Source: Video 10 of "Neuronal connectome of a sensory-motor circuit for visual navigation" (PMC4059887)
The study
The authors trace the neurons linking the eyes to muscles and cilia in the larva of the marine annelid Platynereis dumerilii, and combine this with laser ablation of eyes and tests of larval responses to light. The larva has four pigmented eyes, two on each side of the head, plus two separate, more ventral eyespots.

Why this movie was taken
It belongs to the ablation tests. Both left eyes were destroyed with a laser; the remaining right eye pigment is visible as dark material. Imaging is transmitted-light DIC, with no fluorescent marker. A 750 nm long-pass filter is in the light path at first (the 'dark' condition); it is removed at frame 98, giving uniform white light from the microscope lamp. Frames are 0.1 s apart, 192 in all; scale bar 50 µm. There are two side-by-side panels, which the caption does not explain; whether the right one is another ablated larva or a control is unsure. The blue dot and line in the right panel are also unexplained, probably a position track. Larval age is not given in the caption (probably 3 days).

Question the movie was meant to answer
What, if anything, does a larva with eyes left on only one side do when the light becomes uniform white?

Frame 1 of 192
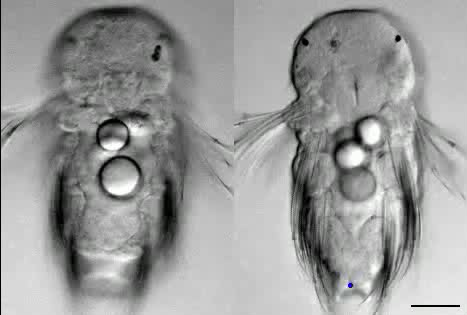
This is an annelid larva whose eyes steer swimming by bending the body. From this study, photoreceptors in the pigmented eyes signal through brain interneurons to motor neurons, which drive the longitudinal trunk muscles and also contact ciliated cells. The circuit compares light on the two sides. Contraction of the longitudinal muscles on one side curves the trunk, turning it into a rudder while cilia provide thrust. Pigment shades each eye's photoreceptors and so makes them directional.

Destroying both left eyes leaves a one-sided input. Uniform white light should therefore look to the circuit like a left-right imbalance, and the test is whether the trunk bends. The light beyond 750 nm used now should barely excite the photoreceptors, making this the near-dark baseline.

In the left panel, eye pigment remains only on the right of the head, in keeping with the ablation. The right panel has one compact pigment spot on each flank, probably the ventral eyespots, so it may be a more ventral focus or another animal. Both trunks are nearly straight, with bundles of chaetae along both flanks and large yolk-derived lipid droplets in the midgut. The mark near the tail may track bending. No one-sided contraction is evident, but a single frame cannot reveal muscle or ciliary activity.

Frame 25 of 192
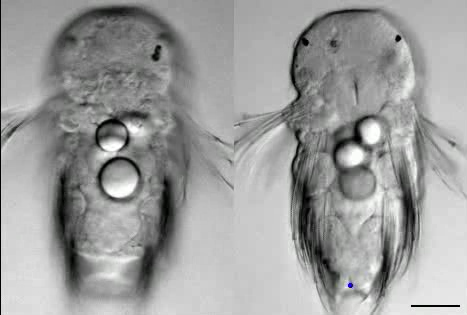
The longitudinal trunk muscles show no one-sided contraction over these 2.4 s of near-dark. In both panels the trunk stays nearly straight, the chaetal bundles keep their spacing along the two flanks, and the mark near the tail in the right panel stays in place. The midgut droplets in the left larva shift by only about a micrometre, along the body axis rather than to one side, so this is not a turn.

For the left larva, this steadiness suggests that losing the left eyes does not by itself leave the trunk held in a bend. With little light reaching the photoreceptors, the surviving right eyes probably give the motor neurons too little extra drive to tip the balance between sides. A weak imbalance below the threshold for contraction remains possible. Ciliary beating cannot be judged here, so stillness of the trunk says nothing about thrust.

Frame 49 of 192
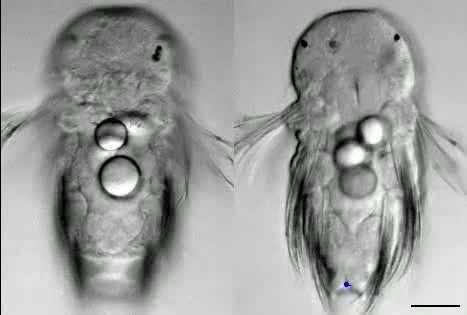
Longitudinal muscles along one flank of the right-panel larva have probably begun to contract, curving its trunk slightly. The trunk holds still for about 1.8 s. Then, within about 0.4 s, the tail swings 4-5 µm toward the flank on the side of the faint extra head spot. That flank's anterior outline folds more deeply, its chaetae splay outward by several micrometres in one quick step, and the head tips slightly the same way. The midgut droplets hardly move, so this looks like a bend rather than drift of the whole animal. The line now trailing the dot supports reading it as a tail track.

The long-pass filter is still in place, so the white-light step cannot be the cause. The bend is probably spontaneous motor activity, though weak sensory input is possible. It may be only the start of a larger bend.

The left larva is not fully still either. Its posterior trunk shifts about 3-5 µm to the right, toward the side that kept its eyes, mostly within 0.5 s. Its head follows by under a micrometre and its anterior midgut droplet slips about a micrometre the other way. That makes a very shallow bend, or relaxation from a slight left one. Eye loss has thus not fixed the trunk to one side.

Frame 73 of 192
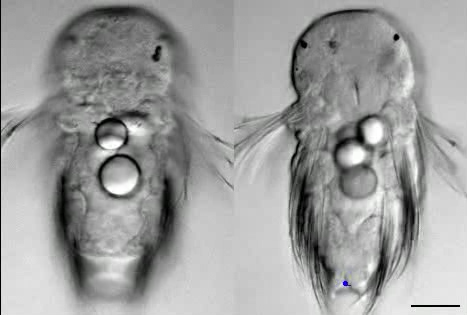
The right-panel larva makes small, reversible trunk bends rather than one growing bend, so the earlier suggestion that this was the start of a larger turn now looks wrong. The tail stays deflected for about 0.8 s, about 1 s in all since the bend formed. It swings back roughly 4 µm within the next 0.4 s and rests near its straighter position for about 0.8 s. It then swings to the same flank again in the final 0.4 s or less, and the head tips very slightly with it, while the midgut droplets stay nearly fixed.

Such brief bends with a return probably reflect short bursts of motor neuron firing, each followed by relaxation of the longitudinal muscles and elastic recoil of the trunk. The repeated side hints at a motor bias, but two bends are too few to establish it. Because the filter is still in place, these twitches are background against which any white-light response must be judged.

The left larva holds its slight rightward shift for about 1.5 s, then its posterior trunk eases back a micrometre or two. Its resting posture therefore also wavers by a few micrometres, but not toward the side bent in the right panel, which weakens the idea of a fixed motor bias.

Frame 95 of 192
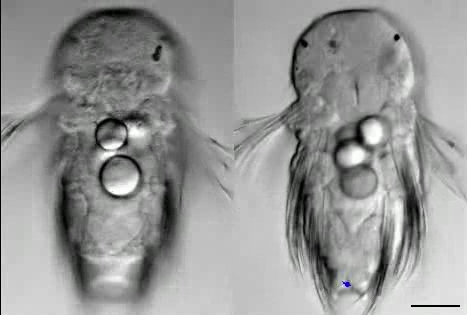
The right-panel larva completes a second brief bend, then starts a third to the same flank, which supports short bursts of motor drive rather than a sustained turn. The second bend deepens a little, to roughly 5-7 µm, and is held for about 0.8 s more, well over 1 s in all. The tail then swings most of the way back, probably as the longitudinal muscles relax and the trunk recoils.

In the last 0.5 s the chaetae snap outward by about 6 µm on both flanks, within about 0.3 s, while the tail moves 2-3 µm to the bending side, the head tips slightly with it and the midgut droplets shift a micrometre or two the other way. Parapodial muscles on both sides have probably raised the chaeta-bearing parapodia, an output distinct from the one-sided contraction that steers. In free larvae, water vibrations evoke a bilateral raising of the parapodia with body contraction (PMC6294549). Handling of the filter may therefore have disturbed the larva, although a spontaneous event is equally possible. White light had not yet come on.

In the left larva the posterior trunk drifts another micrometre or two to the right. Tissue just behind its head changes slightly as the field dims by about 15%, so that change is probably optical.

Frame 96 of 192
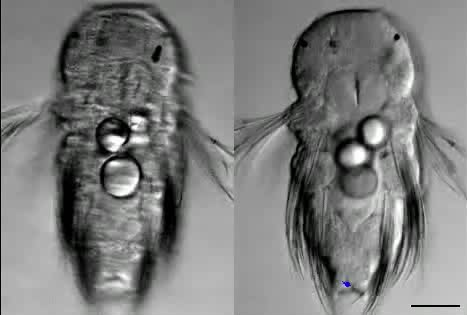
Neither larva's longitudinal muscles produce a bend in this 0.1 s. In the left larva the trunk stays straight and the midgut droplets keep their place within a few micrometres, even though tissue contrast jumps and fine bands cross the whole animal at once. A change so sudden and widespread is probably the light path being altered or jolted as the filter begins to move, not contraction. This makes the optical reading of the earlier tissue change behind the head more likely than a small contraction.

Both fields become darker rather than brighter, as if the edge of the filter or its holder were crossing the beam. In the right panel the head and trunk pigment looks just as it did in the far-red light. The photoreceptors of the surviving right eyes are therefore probably still close to darkness, and no response to white light is expected yet.

The right-panel larva keeps its chaetae fanned and its tail in place. Its small changes in internal detail could also be optical.

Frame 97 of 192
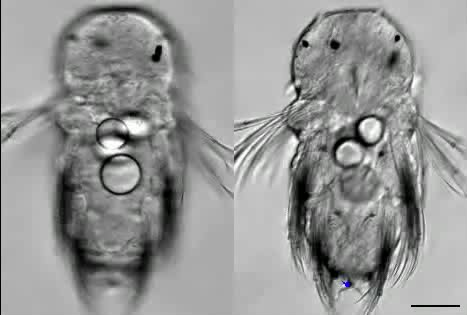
White light has probably just reached the photoreceptors of the surviving right eyes, but the steering muscles of neither larva have answered. Both fields brighten and new tissue detail appears throughout both bodies within 0.1 s, as expected from the filter coming off rather than from contraction. Pigment supports this: a spot in the head and small spots in the trunk and near the tail, pale or invisible beyond 750 nm, now look black because their pigment absorbs visible light. The trunks stay straight and the right-panel tail mark moves by about a micrometre. Small shifts of the midgut droplets are probably optical, since the flanks do not curve with them. Any signal must still pass through the interneurons and motor neurons, so this lack of bending says little yet.

The new view also sharpens a blurred pigment patch beside the right-panel animal's right ventral eyespot, where the left panel shows the right eye. With no obvious counterpart on its left, that larva is probably ablated too, perhaps even the same individual in a more ventral focus. The dark spot nearer the midline, faintly matched in the left panel, differs from the eye pigment, which was already dark in far-red light. It is therefore more likely another pigment cell, of which larvae of this species have several types (PMC12387772), than remains of an ablated eye, though altered pigment is possible.

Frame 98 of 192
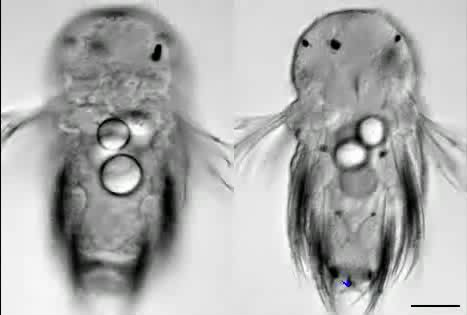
White light is now fully on the photoreceptors of the surviving right eyes, but the longitudinal muscles have not yet answered. The background brightens strongly in both panels, while the flanks keep their outline, the midgut droplets move by only a micrometre or two, and the tail mark in the right panel moves by about a micrometre. Only about 0.1 s has passed since light began to rise, so phototransduction and relay through interneurons to motor neurons may still be under way. The absence of a bend is not yet a negative result.

The brighter light shows three blurred head spots in the left panel matching the sharp spots on the right, and the three midgut droplets match in arrangement too. Both panels therefore probably show the same ablated larva, left dorsal and right ventral, in separate recordings. If so, the earlier difference between them, left twitches in one and a slight rightward shift in the other, reflects variation between recordings, not a treatment difference.

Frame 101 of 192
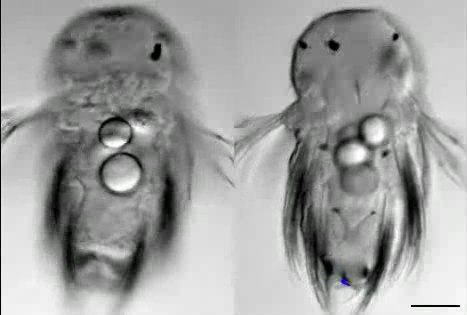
The longitudinal muscles on the left, the side without eyes, have probably begun to contract, bending the trunk in both panels. The posterior trunk swings left by roughly 5 µm in the left panel and the tail by about 3-4 µm in the right, while the midgut droplets shift a micrometre or two the opposite way and the head tips left by about a micrometre. Head, middle and tail therefore form a shallow curve concave to the left, not a drift of the whole animal. The movement first shows about 0.3-0.4 s after the field began to brighten.

If light drives this, excitation of the surviving right eyes reaches motor output on the opposite flank, as if the larva were lit from the right. In this species the photoreceptors' strongest connections are to primary interneurons that cross to the other side (PMC4477197). Bent this way, the rudder would probably steer a free larva left, away from that apparent light. In the dark the left-panel trunk had shifted only slightly, and to the right, which favours a light response. The right-panel twitches, however, were similar in size to this movement and went to the same side, and the tail was still slightly deflected from the last one. Size and persistence must separate them.

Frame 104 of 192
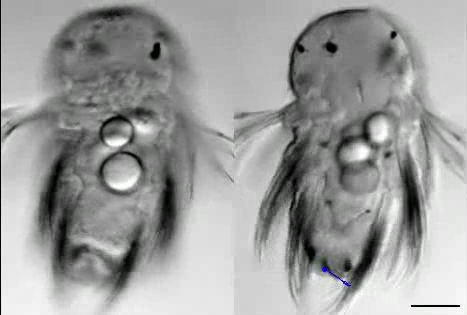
The larva's left longitudinal muscles are now contracting strongly, on the side without eyes. In the right panel the tail swings about 24 µm to the left and headward in 0.3 s, fastest in the first 0.1 s and still advancing at the end. That headward component, and the deeper fold behind the head, fit active shortening of the left flank. The head tips left while the midgut shifts the other way, making a C-shaped trunk. Left chaetae splay widely, probably because the flank is compressed, perhaps with help from muscles at their bases.

This bend is several times larger than the dark twitches, so my remark at frame 101 that the sizes were similar no longer holds. The posterior trunk in the left panel bends the same way, by about 10 µm. Together this strengthens the case that light on the surviving right eyes recruits contralateral motor neurons, perhaps by upsetting left-right balance among interneurons. Whether the drive is sustained remains open.

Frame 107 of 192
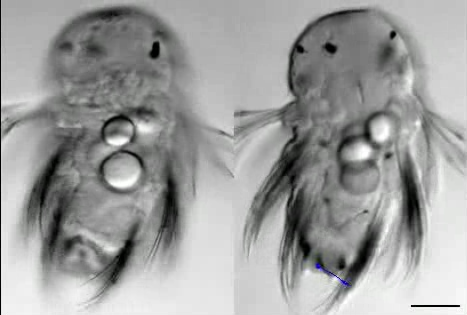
The left longitudinal muscles keep shortening about 0.9 s after full light, and neither recording shows any lasting relaxation. In the right panel the tail advances only about 8 µm further left and headward over 0.3 s, against about 24 µm in the previous 0.3 s. The bend there is probably nearing a balance between muscle force and the stretch of the right flank. In the left panel the posterior trunk still swings left by roughly 10 µm, and its left chaetae splay outward as that flank compresses. The midgut droplets shift about 1-2 µm to the right, deepening the C-shape while the head barely moves.

Chaetae also fan outward on the stretched right flank, where compression cannot push them, so parapodial muscles on both sides are probably active as well as the left trunk muscles. Twisting of the trunk, which would bring single chaetae into focus, could add to this.

Two recordings bending toward the eyeless side support contralateral drive from the surviving eyes. Dark twitches also held for about 1-1.5 s, so amplitude, not yet duration, distinguishes this response.

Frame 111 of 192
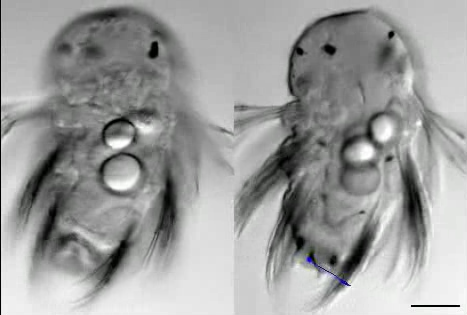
The left longitudinal muscles are still shortening about 1.3 s after full light. In the right panel the tail moves a further 11 µm or so left and headward at a nearly even pace, close to 3 µm per 0.1 s. That matches the previous rate, so my remark at frame 107 that the bend was nearing a force balance looks premature. Slow, steady shortening after the fast first phase suggests motor drive that continues or builds, rather than a single burst, although the viscous give of the stretched right flank could also set the pace.

The tail has now travelled nearly 50 µm. In the left panel the posterior trunk also moves several micrometres further left, and in both the left chaetae are pushed outward as that flank compresses. In the right panel the chaetae of the stretched flank splay further too, which again points to parapodial muscles on both sides. The head tips left by only a micrometre or two, so bending is concentrated in the trunk, as a rudder requires.

The bend has lasted about 1.1 s without lasting relaxation, much like the dark twitches, so it is still size rather than duration that sets it apart.

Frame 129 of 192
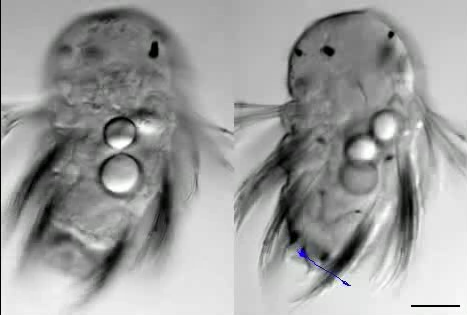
The left longitudinal muscles now hold the trunk bent, about 3 s after full light, with motor drive that wavers but does not stop. In the right panel the tail advances a further 12 µm or so in 0.6 s, slips back 5-7 µm within the next 0.3 s, then regains about 4 µm and nearly settles. A brief dip in motor firing, followed by renewed drive, would explain this partial recoil; fatigue of some fibres is also possible. The near-plateau suggests that shortening on the left now roughly balances stretch on the right, so the force balance proposed at frame 107 came later than I thought.

The left panel shows a smaller recoil of its own, 4-5 µm over about 0.3 s, before its posterior trunk curves further left and its left chaetae splay outward. In the right panel the chaetae of the right flank instead fold back toward the trunk by roughly 20 µm while the bend is held, so parapodial activity on that side has probably ended without releasing the trunk muscles.

Holding for nearly 3 s, against about 1-1.5 s for the dark twitches, the bend now stands apart in duration as well as size. The surviving right eyes therefore probably supply a sustained signal under steady light, as prolonged steering would require.

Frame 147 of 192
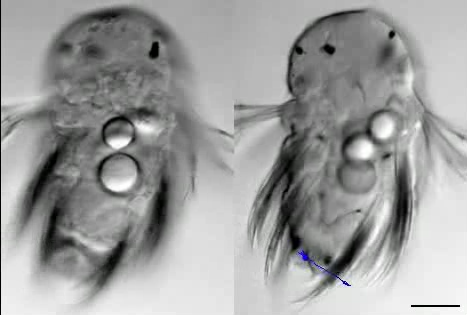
The larva's left longitudinal muscles hold the right-panel bend for roughly another 1.6 s, then begin to ease about 4.8 s after full light. The tail stays within about a micrometre or two of its place until the last 0.2-0.3 s, when it slips back 4-5 µm and the midgut droplets move 2-3 µm the opposite way. The C-shape is therefore opening slightly, though most of the bend remains.

The left chaetae fold back toward the trunk much farther, by about 20 µm at their tips, and start roughly 0.6 s before the tail moves; the right chaetae also finish folding in. Parapodial muscles have probably changed activity on their own, since so little unbending could hardly carry the chaetae that far.

In the left panel the posterior trunk eases on a different schedule. It slips about 5 µm near 3.6 s after full light, recovers within 0.3 s, then eases slowly by a few micrometres as its left chaetae fold inward. Both bends are thus slightly weaker by the end of the interval, perhaps because drive from the right eyes wanes as photoreceptors adapt, but the unlike time courses fit passing dips in motor output just as well.

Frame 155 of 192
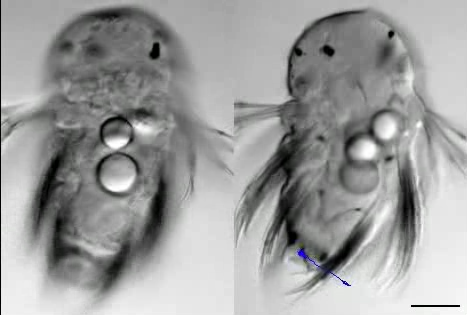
The larva's steering muscles now behave differently in the two recordings about 5.7 s after full light. In the right panel the left longitudinal muscles contract again: the tail holds for about 0.3 s, then regains roughly 5 µm left and headward by the end of the interval, while the midgut droplets shift 2-3 µm to the right and the C-shape deepens. The left chaetae fan back out by 15-20 µm at their tips, and the right chaetae fan out too, by about 10 µm. Movement on both flanks is too large and too symmetrical for so small a bend to produce, so parapodial muscles are probably recruited along with the left trunk muscles.

In the left panel the posterior trunk briefly regains 3-4 µm, then eases to the right by about 9 µm over 0.5 s, and the left chaetae fold further inward, yet the trunk remains curved left.

Shared waning through photoreceptor adaptation, suggested at frame 147, now looks less likely, because the right-panel easing was a passing dip. Steady light probably sustains a bias toward the left, while fluctuating motor output sets its strength from moment to moment.

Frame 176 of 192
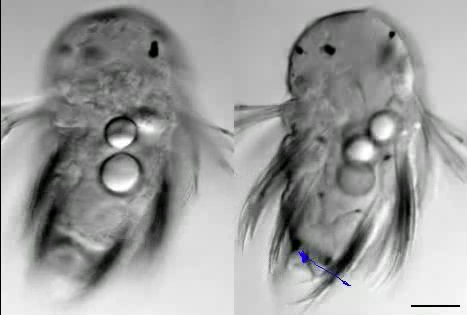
The larva's left longitudinal muscles still hold the trunk bent in both recordings about 7.8 s after full light, but the two have swapped phase. In the left panel they shorten again in steps: the posterior trunk swings about 7 µm left within 0.3 s, eases by nearly as much, then swings roughly 10 µm left over the last second. Its left chaetae splay outward, and the anterior midgut droplet ends 4-5 µm further right. In the right panel the tail advances another 2 µm or so, wavers around that position until about 1 s has passed, then slips back 5-6 µm over the next 0.8 s and settles. The droplets there shift 2-3 µm left and the chaetae fold inward on both flanks, so this bend opens slightly.

These opposite changes under constant light further weaken steady photoreceptor adaptation as the explanation. Motor output probably fluctuates independently in each recording around a sustained left bias set by the surviving right eyes. The right-panel tail still keeps about 54 µm of its displacement, so the drive has clearly not ended.

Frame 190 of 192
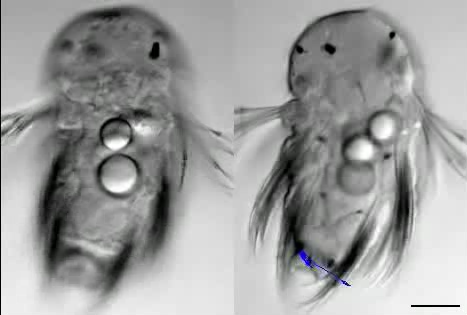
The larva's left longitudinal muscles lose much of their hold in the left-panel recording about 9 s after full light. The bend persists for roughly 0.9 s; then, within 0.3 s, the posterior trunk swings more than 10 µm to the right and tailward. The midgut droplets shift about 5 µm left and the left chaetae fold inward, so the C-shape opens. This abrupt release suggests a sudden drop in left motor drive with elastic recoil, though right-flank muscles could be pulling too. Some left curvature remains.

In the right panel the tail slips back several micrometres over about 0.7 s, then partly recovers while most of the bend holds, as when motor drive wavers.

Both recordings, probably of one larva, thus show a bias toward the eyeless side under constant light, but its strength varies. Because both ease here, slow adaptation as a contributor cannot be excluded. The result fits contralateral drive from the surviving right eyes, although bending alone does not reveal which neurons carry it.

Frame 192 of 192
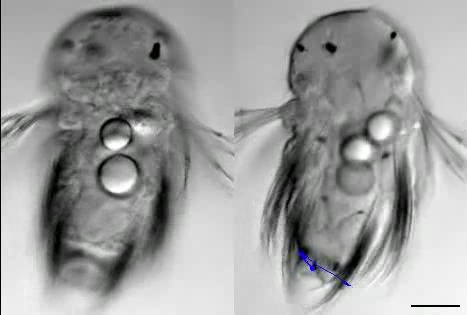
The larva's left longitudinal muscles relax further in the right-panel recording about 9.4 s after full light, so the partial recovery noted at frame 190 did not last. The tail slips roughly 6 µm right and tailward in 0.2 s, while the midgut droplets shift about 2 µm left and the head tips very slightly right. Head, middle and tail thus reverse the earlier bend together, as expected if left motor drive falls and the stretched right flank recoils.

The left chaetae fold inward by about 12 µm at their tips, probably helped by muscles at their bases. In the left panel the posterior trunk eases only slightly.

Both trunks remain curved left, and the right-panel tail keeps about 40 µm of its displacement, down from 54 µm. The bias toward the eyeless side therefore outlasts these lapses, but its late weakening keeps slow adaptation possible; the movie ends too soon to separate that from fluctuating motor output.

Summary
The larva steers by shortening the longitudinal muscles of one flank, which turns its trunk into a rudder. In this study, eye photoreceptors reach those muscles through brain interneurons and motor neurons; their strongest connections are to interneurons that cross to the other side (PMC4477197). With both left eyes destroyed, uniform light probably registers as stronger on the right.

In near-dark (0 to about 9.5 s), the left-panel posterior trunk wavered by a few micrometres, mainly to the right. The right-panel trunk made two leftward twitches of about 4-7 µm, each held for 1-1.5 s, and began a third. The field dimmed as the filter moved, began to brighten at 9.6 s and was fully lit at 9.7 s. By 10.0 s both trunks were bending left, toward the eyeless side. The right-panel tail moved about 24 µm in the next 0.3 s, then more slowly, reaching nearly 50 µm by 11.0 s. The left muscles held a wavering bend until the end (19.1 s), when the right-panel tail still kept about 40 µm of its displacement. The panels probably show one larva at two focal depths, in separate recordings.

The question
The larva bends toward the side without eyes, about 0.3-0.4 s after light begins to rise, and stays bent for over 9 s. Frames 1-96 give the near-dark baseline, 100-111 the onset, and 129-192 the hold with partial easing.

The movie answers the behavioural question clearly: the bend is larger and longer than the dark movements and appears in both recordings. It answers the cause only partly. Contralateral drive from the right eyes fits, and other movies of this study agree: lighting one side's eyes bends the opposite flank in a negatively phototactic larva (Video 8), and each lighting of the right eyes raises calcium in a left ventral longitudinal muscle (Video 11). Video 8 also shows same-side bending in positive phototaxis, so the side depends on the larva's state. The ventral eyespots remain here, but they cannot mediate phototaxis at 3 days (PMC4477197). No intact or right-ablated larva is shown under this uniform light, and laser damage could bias the motor system. Which neurons act, and whether a free larva would turn, cannot be seen.

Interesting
1. In near-dark the right-panel trunk bent left three times (frames 44-57, 70-85 and from 91), while the left-panel trunk shifted slightly right (frames 25-45). If this is one larva, ablation has probably not left a fixed motor bias; confidence is low with so few events. Long recordings in darkness of intact, left-ablated and right-ablated larvae would tell.

2. The chaetae moved partly independently of the trunk, often on both flanks. They snapped outward on both sides at frames 91-93, just before the filter moved; fanned on the stretched flank too during the bend (101-112); and folded and fanned again on both flanks while the tail moved little (139-160). Separate control of parapodial muscles is likely, with moderate confidence. The first event resembles the bilateral startle evoked by water vibration (PMC6294549), so handling may have caused it. Calcium imaging of parapodial and longitudinal muscles, with the filter moved without touching the stage, would test this.

3. Under constant light the bend wavered, mostly in opposite phase between panels (clearest at frames 146-180), yet eased in both by the end. Fluctuating motor output probably rides on a sustained eye signal, perhaps with slow adaptation; confidence is moderate for fluctuation and low for adaptation. Longer light steps with calcium imaging of photoreceptors and motor neurons would separate them.

